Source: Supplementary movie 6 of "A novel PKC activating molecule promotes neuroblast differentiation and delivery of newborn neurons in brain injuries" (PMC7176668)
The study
The authors study EOF2, a plant-derived lathyrane diterpene tested for effects on protein kinase C (PKC), on release of the growth factors neuregulin 1 and TGFα, and on formation of new neurons in cultures and injured mouse brain.

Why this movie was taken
It belongs to the growth factor release tests. Serum-starved HEK293T cells express mCherry-TGFα-GFP, with mCherry on the extracellular part of the membrane-anchored precursor and GFP at the other, C-terminal end. Going by the order in the text, the cells were treated with EOF2 (5 µM); the caption gives only the movie number, so the treatment is not fully certain. Single panel: mCherry/GFP ratio in pseudocolour, with red a high and blue a low ratio; loss of the mCherry part from the cell would lower it. Black is background. Widefield, 40× air objective; the methods give one image per minute, and assays ran up to 180 min. There is no clock or scale bar in the frames.

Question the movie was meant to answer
Does the mCherry/GFP ratio of the TGFα reporter change over time during treatment, and if so, how and where in the cells?

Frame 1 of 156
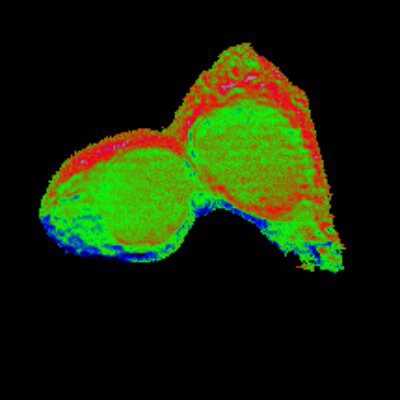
Two touching HEK293T cells carry a reporter version of pro-TGFα, a growth factor precursor that spans the membrane once. Its mCherry-tagged ectodomain faces the outside, or the lumen of the ER and Golgi on the way to the surface, while its GFP-tagged tail stays in the cytosol. In other work, surface metalloproteases, chiefly ADAM17, cut the precursor close to the membrane, and PKC activity promotes this cut. The freed ectodomain can then activate EGF receptors, leaving the tail behind. Serum starvation should keep such signalling low, so the experiment asks whether EOF2, the probable treatment, drives shedding and lowers the mCherry/GFP ratio.

At the start, both cells hold plenty of mCherry relative to GFP, so much of the precursor is probably still intact, although the ratio is relative and cannot give the uncut fraction. The ratio is intermediate over the large, rounded areas that are probably nuclei, where widefield imaging likely collects signal from membrane above and below, and high in much of the surrounding cytoplasm. Low ratios line the same side of both cells, with high ratios opposite; this shared direction suggests a slight offset between channels rather than local shedding. One frame cannot show cleavage, so this is the baseline.

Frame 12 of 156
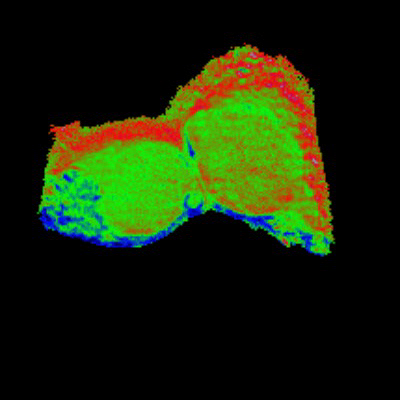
Over roughly 11 minutes, if each frame is one image, the cells remodel their edges more than they change their overall mCherry/GFP ratio. The left cell pushes out a thin corner of cytoplasm on its free side, draws it back and extends it again, as living HEK293T cells do when actin-driven protrusions fail to anchor firmly. Its neighbour's tip broadens.

The clearest ratio change is in the left cell's cytoplasm beside the nucleus, where low-ratio patches become more numerous and distinct. They could be membranes holding cleaved, GFP-tagged tails, or newly made precursor whose mCherry has not yet matured. Moving organelles imaged in slightly misaligned channels could also contribute. Much of the cytoplasm opposite keeps a high ratio, so there is no cell-wide loss of ectodomain yet. The outer low-ratio rims keep the same orientation as the edges move, which supports a channel offset. A narrow low-ratio strip at the cell-cell contact becomes clearer, but may share that cause.

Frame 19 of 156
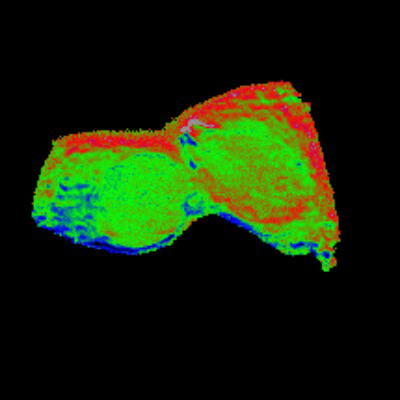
The right-hand cell pulls in the broad lobe on its free side, slowly at first and faster after frame 15, and its rounded nuclear region becomes flatter. At the opposite end its narrow tip lengthens, so the cell is redistributing its body rather than simply shrinking. Actomyosin contraction with loss of adhesion probably drives the retraction. PKC activation can alter both in other cells, but HEK293T cells also do this spontaneously. The left cell's restless corner settles into a smooth edge.

The left cell's mCherry/GFP ratio has slipped slightly, over its nucleus and on average, while its high-ratio band stays. This could be the start of ectodomain loss, but a change in cell shape or focus could produce a drop this small. The right cell keeps its average ratio; the dip over its flattened nucleus is probably geometric. Near the top of the contact, very high and low ratios now lie side by side. Such pairing fits a reporter-rich membrane, perhaps at the rim of the right nucleus, seen slightly displaced between channels better than local shedding, and it strengthens the offset explanation for the contact strip.

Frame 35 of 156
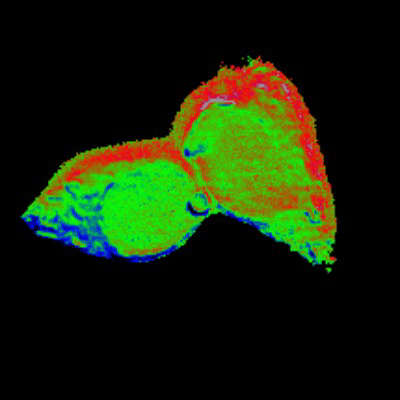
Both cells are changing shape faster than their reporter ratio changes overall. After about frame 24 the left cell draws in its upper free corner, so its blunt end tapers to a point. The right cell pushes its upper part outward into a dome, partly reversing the earlier retraction. This looks like local contraction balanced by protrusion, not progressive rounding, and need not involve PKC.

In the left cell, low ratios fill more of the cytoplasm between nucleus and tapering end, especially around frame 30, then break into distinct curved strands. Cleaved tails could gather there, but membrane crowding with channel offset could do the same. Low ratios now cover about 15% of this cell against 10% at the start, and its nuclear region stays below its starting level, so a small fall persists through the shape change. The right cell's average is unchanged and both high-ratio bands persist, so any ectodomain loss is still slight and confined to one cell.

A round body at the lower end of the contact sharpens into a ring, perhaps a vacuole or trapped membrane bleb. The very high-ratio arc follows the right nucleus's rim, so perinuclear ER or Golgi, or the wall of a compartment pressed against it, is likely.

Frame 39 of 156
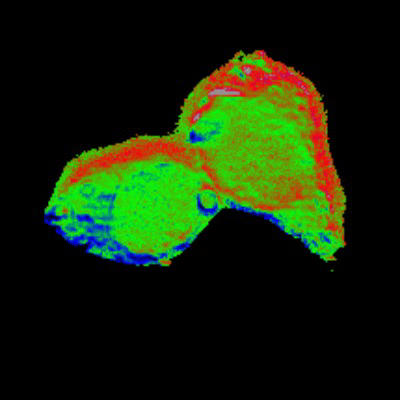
The left cell pulls back the pointed end it had just formed, mostly after frame 37. The tip shortens more than the small shift shared by both cells explains, and the end becomes blunt again, so a weakly anchored protrusion has probably let go under actomyosin tension. The right cell fills out its free upper shoulder, but its dome hardly advances beyond that shared shift. Its earlier outward push has therefore turned into local reshaping.

Reporter ratio hardly changes over these few minutes. The left cell stays somewhat below its starting ratio, while the right cell does not. The left cell's low-ratio strands rearrange as their cytoplasm is compressed, and small ring-like outlines, perhaps vesicles, appear among them. In the right cell, the very high-ratio structure at the nuclear rim lengthens, shrinks and ends as a short bar; a low-ratio partner lies just beneath it until frame 38. This pairing favours a bright, mobile perinuclear membrane imaged with channel offset over local ectodomain cleavage. The low-ratio patch near the contact shrinks and returns, so it does not show progressive shedding.

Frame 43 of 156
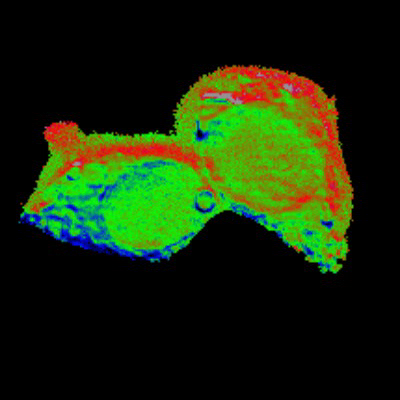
The left cell switches from retraction to protrusion. From frame 40 it re-extends the pointed end it had just withdrawn, most of it by frame 42, and from frame 42 it pushes a blunt knob out of its upper free corner, which is larger by frame 43. Such rapid local outgrowth could be a pressure-driven bleb or a small actin-driven lobe. The right cell's peaked dome rounds and broadens, mostly at the last step.

The knob has a high mCherry/GFP ratio, opposite to what ectodomain loss there would give. However, thin cytoplasm, or a moving edge caught at different moments in the two channels, could raise the ratio artificially. Low-ratio strands reach somewhat further along the left nucleus's upper rim, but both cells keep their high-ratio bands, so general shedding is still not evident.

A ring-like vesicle in the left cell has high ratio above and low below, as channel offset predicts. The ring at the contact has a low-ratio wall almost all round with a thin high-ratio fringe outside its upper part. Offset probably contributes there too, although some enrichment in GFP-tagged tails cannot be excluded.

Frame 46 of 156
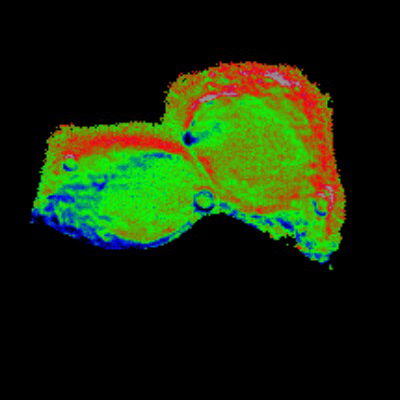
The left cell spreads its free upper corner instead of pulling the knob back. The edge on either side advances to about the knob's level, with small bumps in frame 44, so the knob is absorbed into a squared corner by frame 45. This favours an actin-driven lamella over a retracting bleb. The lower pointed tip retracts, mostly by frame 45. The right cell extends its shoulder above the contact, while its nuclear region shifts toward its neighbour.

The knob's high mCherry/GFP ratio softens as it merges, which supports thin or moving cytoplasm as its cause. Low-ratio patches beside the left nucleus broaden at frame 44, then separate into strands again, and neither cell's average ratio changes, so no further ectodomain loss is evident here.

A ring-like outline, probably a vesicle, emerges near the right cell's lower tip, with low and high ratios on opposing sides. The contact ring again carries a high-ratio upper fringe over a strongly low-ratio underside, the pattern channel offset predicts.

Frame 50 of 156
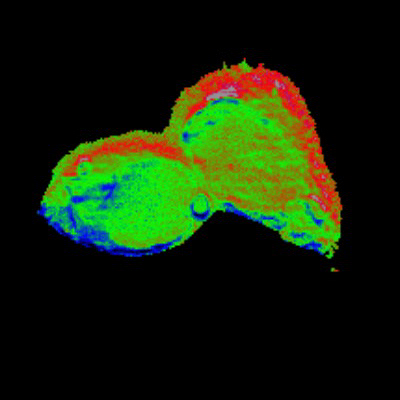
The left cell gives up the squared corner it had just built. The corner holds through frame 48, softens slightly at frame 49, then collapses in a single step by frame 50, leaving a rounded, sloping edge and carrying the nearby vesicle inward. Such an abrupt loss after a stable pause suggests that weak adhesions released under cortical tension. The right cell draws in its free upper side while its dome peaks at frame 48, then rounds again with fine spikes, perhaps filopodia or retraction fibres.

The left cell's low-ratio membranes gather into fewer, thicker strands as the cytoplasm compacts. Its nuclear region looks slightly lower in mCherry/GFP at frame 50, but one late change that coincides with a shape change cannot establish shedding, and both high-ratio bands persist. A low-ratio arc emerges beneath the right nucleus's high-ratio bar from frame 48, and the contact ring becomes low mainly along its lower side. Both patterns favour channel offset over local cleavage.

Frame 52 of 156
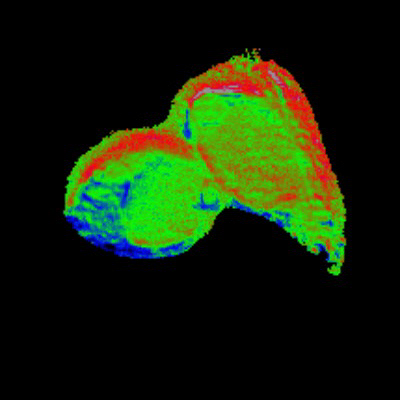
The left cell continues its collapse by pulling in the pointed tip as well, mostly by frame 51. The tip retreats much further than the small drift of the cell contact, and the nuclear region moves toward the neighbour, leaving the cell rounder. Lost adhesion under actomyosin tension probably explains this. The right cell does the opposite at its lower end: a thin tail, seen at first only as a detached fragment, becomes continuous and thicker by frame 52, probably as cytoplasm flows into it.

Low mCherry/GFP ratios now cover more of the left cell's compacted cytoplasm, as a tight mesh between nucleus and free end. Because the same cell's high-ratio band stays strong, crowded membranes explain this better than general ectodomain shedding, though local build-up of cleaved tails remains possible. The contact ring loses its upper outline and leaves a low-ratio cup, so that vacuole may be collapsing or leaving focus. The left cell's upper vesicle also stops being recognisable.

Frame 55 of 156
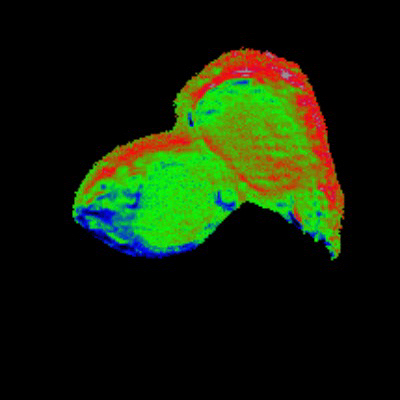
The left cell moves toward its neighbour, mostly by frame 54, and tapers again at its free end. The contact shifts the same way while the right cell's far edge barely moves, so tension across the junction is probably compacting the pair, beyond simple drift. The right cell's tail shortens, leaving a brief isolated fragment at frame 53, as a thinning retraction fibre might. Its dome loses its spikes, and its nuclear rim changes from flat to arched.

The left cell's low-ratio mesh opens into separate strands, one extending inward from the free tip by frame 54 and thickening by frame 55. This reversal favours membrane rearrangement over accumulating cleaved tails. The left high-ratio band narrows slightly, but the right cell's stays strong, so general ectodomain loss remains unproven. The right nuclear-rim bar breaks up, and the low-ratio strip above the contact briefly swings sideways, as mobile membranes could. The contact vacuole's cup is clear again at frame 55, so its collapse now looks unlikely.

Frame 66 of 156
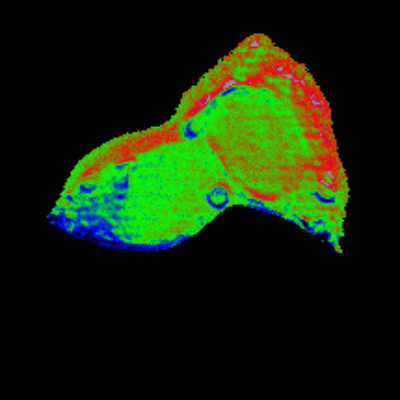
The pair reverses its compaction and spreads outward from both free ends. The left cell extends its tip steadily, much further than the contact shifts, while the right cell smooths its shoulder above the contact by frame 61 and draws its dome into a peak, mostly after frame 62. This suggests renewed actin-driven protrusion and re-anchoring after the earlier release.

The peak's mCherry/GFP ratio softens to intermediate as it extends, but high-ratio cytoplasm remains along its flank. The left cell's high-ratio band also weakens around frames 59–62, then partly recovers, so thinning or moving cytoplasm explains both better than lasting ectodomain loss.

Several vacuole-like bodies become clearer: the contact cup is again a complete ring, a low-ratio crescent curves around one above it, and another appears in the right cell's tail from frame 57. High-ratio caps over low-ratio undersides fit channel offset, and the contact ring's persistence argues against its collapse. Its nearly complete low-ratio wall, however, keeps GFP-tail enrichment possible.

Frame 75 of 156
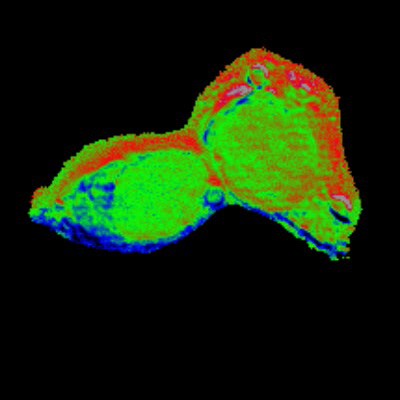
The left cell keeps extending its free end while the right cell pulls its peak back toward the nucleus. The left tip creeps outward until frame 73, then advances sharply by frame 75 with a small knob beside it, while the contact hardly moves. A burst of actin-driven protrusion, or a bleb, could do this. The right cell lowers and broadens its dome by frame 72, and after frame 73 its thin tail fills into a blunt lobe, as cytoplasm is probably redistributed.

A vesicle-like body appears in the dome from frame 67, is a clear ring by frame 71, and then lies close to the nucleus. It and the enlarging tail body have high-ratio caps over low-ratio undersides, which supports channel offset. The contact ring blurs at frame 73 and returns, so brief defocus is likelier than collapse.

Both high mCherry/GFP bands persist and neither cell's ratio changes much in this interval. Against the first frame, however, about 74 minutes in, if each frame is one image, the cells differ. The left is clearly lower, with low ratios over about 19% of its area instead of 10%, while the right is only slightly lower. If this is ectodomain loss, it has been slow and mostly in one cell.

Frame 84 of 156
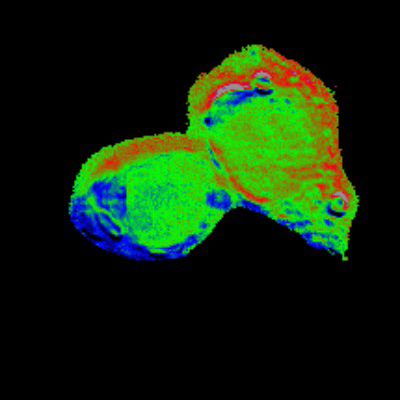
The left cell abruptly loses the extension it had been building. Its small knob is gone by frame 76, the pointed tip holds with small fluctuations through frame 82, then it retracts steeply and leaves a blunt, rounded end by frame 84. Probably its adhesions failed under actomyosin tension, as in the earlier collapse. The right cell instead bulges its shoulder outward above the contact from frame 81.

A large, ring-like body, perhaps a vacuole, emerges in the left cell around frames 78–79, then flattens into parallel bands as the cytoplasm compacts. Low ratios spread around it, so crowded membranes could again explain them, though GFP-tail enrichment remains possible.

The right cell now starts to lose mCherry/GFP as well. Its nuclear region, steady until about frame 75, is lower from frame 81, and the left nuclear region sinks further. Frame 84 adds a sharp dip in both cells at once, including the right dome. Such a shared one-frame drop, like a smaller one at frames 77–78, is probably a focus or intensity fluctuation on top of the slower trend, which could be ectodomain loss.

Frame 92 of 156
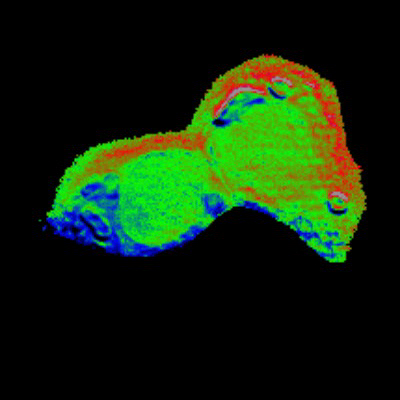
The left cell rebuilds the free end it had just lost. Its blunt edge sharpens at frame 85 and reaches out as a point by frame 87, then stays extended with a ragged, shifting tip while the contact hardly moves. This fits another cycle of actin-driven protrusion after adhesion failure. The right cell draws its bulging shoulder back into a slope, then lowers its dome after frame 89, and its fragmented tail fills into a blunt end by frame 92.

High mCherry/GFP ratios return in the right dome at frame 85, so the sharp dip one frame earlier was transient. The recovery is incomplete: both nuclear regions stay lower than before frame 75 and drift slightly further down, and low ratios cover about a quarter of the left cell even after it re-extends. Because the decline outlasts the compaction, gradual ectodomain loss is becoming a better explanation than crowding, although focus drift or bleaching could contribute. Within this trend, the left cell's low-ratio sheet opens into separate patches and an elongated ring as its cytoplasm spreads.

The high-ratio line along the contact fades with its low-ratio partner, so the junction or nuclear rim has probably tilted or moved out of focus.

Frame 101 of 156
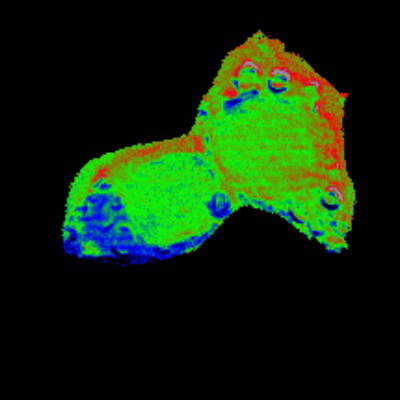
The two cells exchange roles again: the left cell retracts while the right cell protrudes. The left cell's pointed end becomes unsteady, and its upper free corner pushes out into a square by frame 98. The corner then collapses into a rounded slope by frame 101 as the point also shortens, probably another failure of weak adhesions. The right cell raises its dome, mostly between frames 95 and 97 and again at frame 100, ending in a broad peak, while the contact moves only slightly.

The long high-ratio arc at the right nucleus breaks up from frame 95, and by frames 97–98 part of it caps a ring-like vesicle beside the existing one. At least part of the arc was therefore probably this vesicle's membrane rather than ER or Golgi. The low-ratio bar stays at the nuclear rim, so the two need not be one displaced structure.

The contact body sharpens into a low-ratio ring, keeping GFP-tail enrichment possible. The left cell's low-ratio mesh thickens on compaction. The right cell's high-ratio area has shrunk to about 26%, from 43% at the start, although its flank is still strong; the left cell stays well below its starting ratio. The fall now involves both cells, as gradual ectodomain loss would, but focus drift or bleaching is not excluded.

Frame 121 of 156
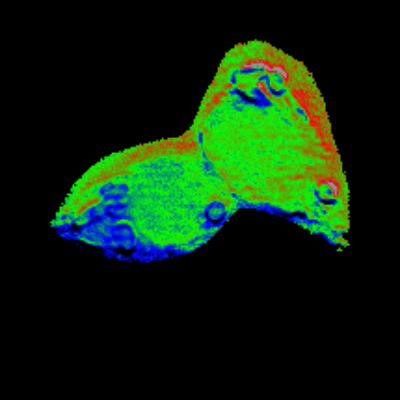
The left cell completes its retraction by about frame 105, then rebuilds its point steadily to frame 121, reaching beyond what the contact's smaller shift in the same direction explains. This is probably another cycle of adhesion release and actin-driven protrusion. The right cell lowers its dome early and squares its free shoulder, then draws that corner in between frames 111 and 114, leaving a smooth slope.

The right dome's two vesicles meet by frame 114 and share one long high-ratio cap over irregular low-ratio walls by frame 121. Two outlines can still be told apart, so they may simply be pressed together; widefield cannot show whether their membranes are joined.

The left nuclear region gains lower mCherry/GFP ratios, patchily from frame 114 and more widely by frame 121, while its high-ratio band softens. The right cell falls too: its nuclear region is clearly lower than at frame 101, and its high-ratio area shrinks from about 26% to 18%, leaving mainly a strip along the flank. Because the decline continues while the left cell extends, compaction explains it poorly. Gradual ectodomain loss fits well. Focus drift could contribute, and steady mCherry bleaching alone would not be expected to start so much later in one cell than in its neighbour.

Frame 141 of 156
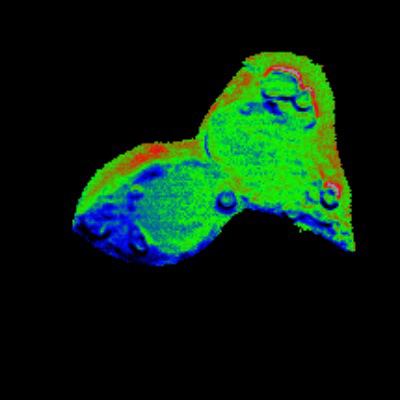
Both cells now show a clear fall in mCherry/GFP. The left nuclear region sinks further from about frame 129 and is widely low by frame 141. The right nuclear region declines from about frame 130, and its long-lasting high-ratio flank softens; high ratios cover about 9% of the right cell, half of the share at frame 121. A brief rise in both cells at frame 136 is gone one frame later and is probably an imaging fluctuation. This strengthens the case for gradual loss of the TGFα ectodomain, perhaps by metalloprotease cleavage, collected from membrane above and below the nuclei. The left cell's high-ratio band stays strong, however, so the fall is uneven, and focus drift or some bleaching remains possible.

The left cell loses its extended tip at frames 126–127, rebuilds it by frame 130 and broadens it, then sharpens it and starts to withdraw it again at frames 140–141, further than the contact shifts, so weak adhesion has probably failed twice. The right cell lowers and flattens its dome late.

The dome's two vesicles resolve as separate, touching rings by frame 131 and remain so. The contact ring keeps an almost complete low-ratio wall, which could reflect GFP-tail enrichment, but a high-ratio fringe at frame 131 shows that channel offset still contributes.

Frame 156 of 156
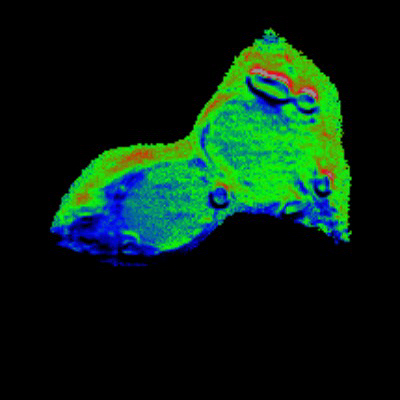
Both cells end the recording after a large, uneven fall in mCherry/GFP. Low ratios now cover about half of the left cell, against a tenth at the start. High ratios survive in only about 6% of the right cell, against 43%, mostly as caps on its vesicles. Its flank fades in this interval, its nuclear region is patchily lower, and the left cell's high-ratio band weakens. This persistence fits progressive loss of the TGFα ectodomain, perhaps through metalloprotease cleavage. With no untreated cell or separate channels in this recording, focus drift or some bleaching remains possible, and nothing shows PKC involvement.

The left cell finishes withdrawing its tip by about frame 143, re-extends it by frame 149, holds, then reaches further by frame 156. The right cell pulls its dome into a peak after frame 149 while its tail shortens slightly, so protrusion and retraction continue and the cells look viable. The tip of this peak carries a low-ratio patch from about frame 147, unlike the high-ratio knob the left cell once pushed out. In a related neuregulin reporter, PKC-driven ratio falls were often fastest in protrusions (PMC4929465), but weak signal at a thin edge could also do this.

The dome's two vesicles stay distinct, though the larger rounds up and then flattens. The contact ring gains a high-ratio cap by frame 156 and its lumen is no longer uniformly low, so channel offset is likely to explain much of its pattern.

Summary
TGFα is made as a membrane-spanning precursor. In other work, metalloproteases such as ADAM17 cut off its outer part, and PKC promotes this. Here a cut that releases mCherry and leaves the GFP-tagged tail would lower mCherry/GFP.

Two touching HEK293T cells start with intermediate ratios over their nuclei and high ratios in the cytoplasm along one side. The left cell slips slightly within the first 20–35 frames and then falls slowly. The right cell stays almost level until about frame 75 (74 min, at one image per minute), then falls as well. Both fall fastest after about frame 110. By frame 156 (155 min) low ratios cover about half of the left cell, against a tenth at the start, and high ratios only about 6% of the right cell, against 43%. Brief dips and rises shared by both cells, as at frames 84 and 136, are probably imaging fluctuations on this trend.

Meanwhile the left cell repeatedly extends and loses its free end, the right cell reshapes its dome and tail, and vacuole-like rings become conspicuous. Both cells stay attached and motile.

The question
Yes, the mCherry/GFP ratio falls, gradually and in both cells. Frames 1, 39, 92, 121 and 156 show it best. The left nuclear region falls earlier and further; the right follows from about frame 75–80, and its high-ratio flank, strong until about frame 100, is mostly lost by frame 156. Nuclear regions are the safest guide, since channel offset distorts edges and rings most. They probably report membrane above and below, so the fall does not locate cleavage.

The movie answers the question partly: it shows the change, consistent with ectodomain shedding. Steady mCherry bleaching fits poorly, because the neighbours begin falling at different times and the fall speeds up; focus drift could contribute. Another recording from this study (Supplementary movie 5), perhaps the vehicle control although its treatment is not stated, shows no net fall over 185 frames, while Supplementary movie 7 falls much further. With the same type of TGFα reporter, vehicle left the ratio unchanged, and the fall caused by another diterpene, ER272, was abolished by PKC inhibitors (PMC8115324). This movie itself cannot implicate EOF2, PKC or a protease.

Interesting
Large vacuole-like rings become more obvious: frame 1 has only an indistinct body at the contact, which looks ring-like from about frame 4 and sharp by frame 35, and several are present by frame 156. They could be macropinosomes, swollen endosomes or stress vacuoles; the PKC activator PMA stimulates macropinocytosis in other cells (PMC10615368). I am fairly sure of the increase, not of their identity. Fluorescent dextran uptake and Rab5 or LAMP1 markers, with and without EOF2, would test this.

The left cell rebuilds and loses its free end repeatedly, with collapses around frames 38–39, 50–52, 83–84, 101–105, 126–127 and 141–143. Weak adhesions failing under actomyosin tension are likely. The cycling is clear, its cause is a guess, and it may be normal for these cells. Paxillin and F-actin imaging, a myosin inhibitor and untreated controls would test it.

The left cell's ratio falls before its neighbour's. Reporter level, protease activity or PKC response could differ between them. The delay is measurable, but with two cells and possible focus differences, confidence in a biological cause is low. Registered single-cell traces from many cells, with a PKC activity reporter, would help.

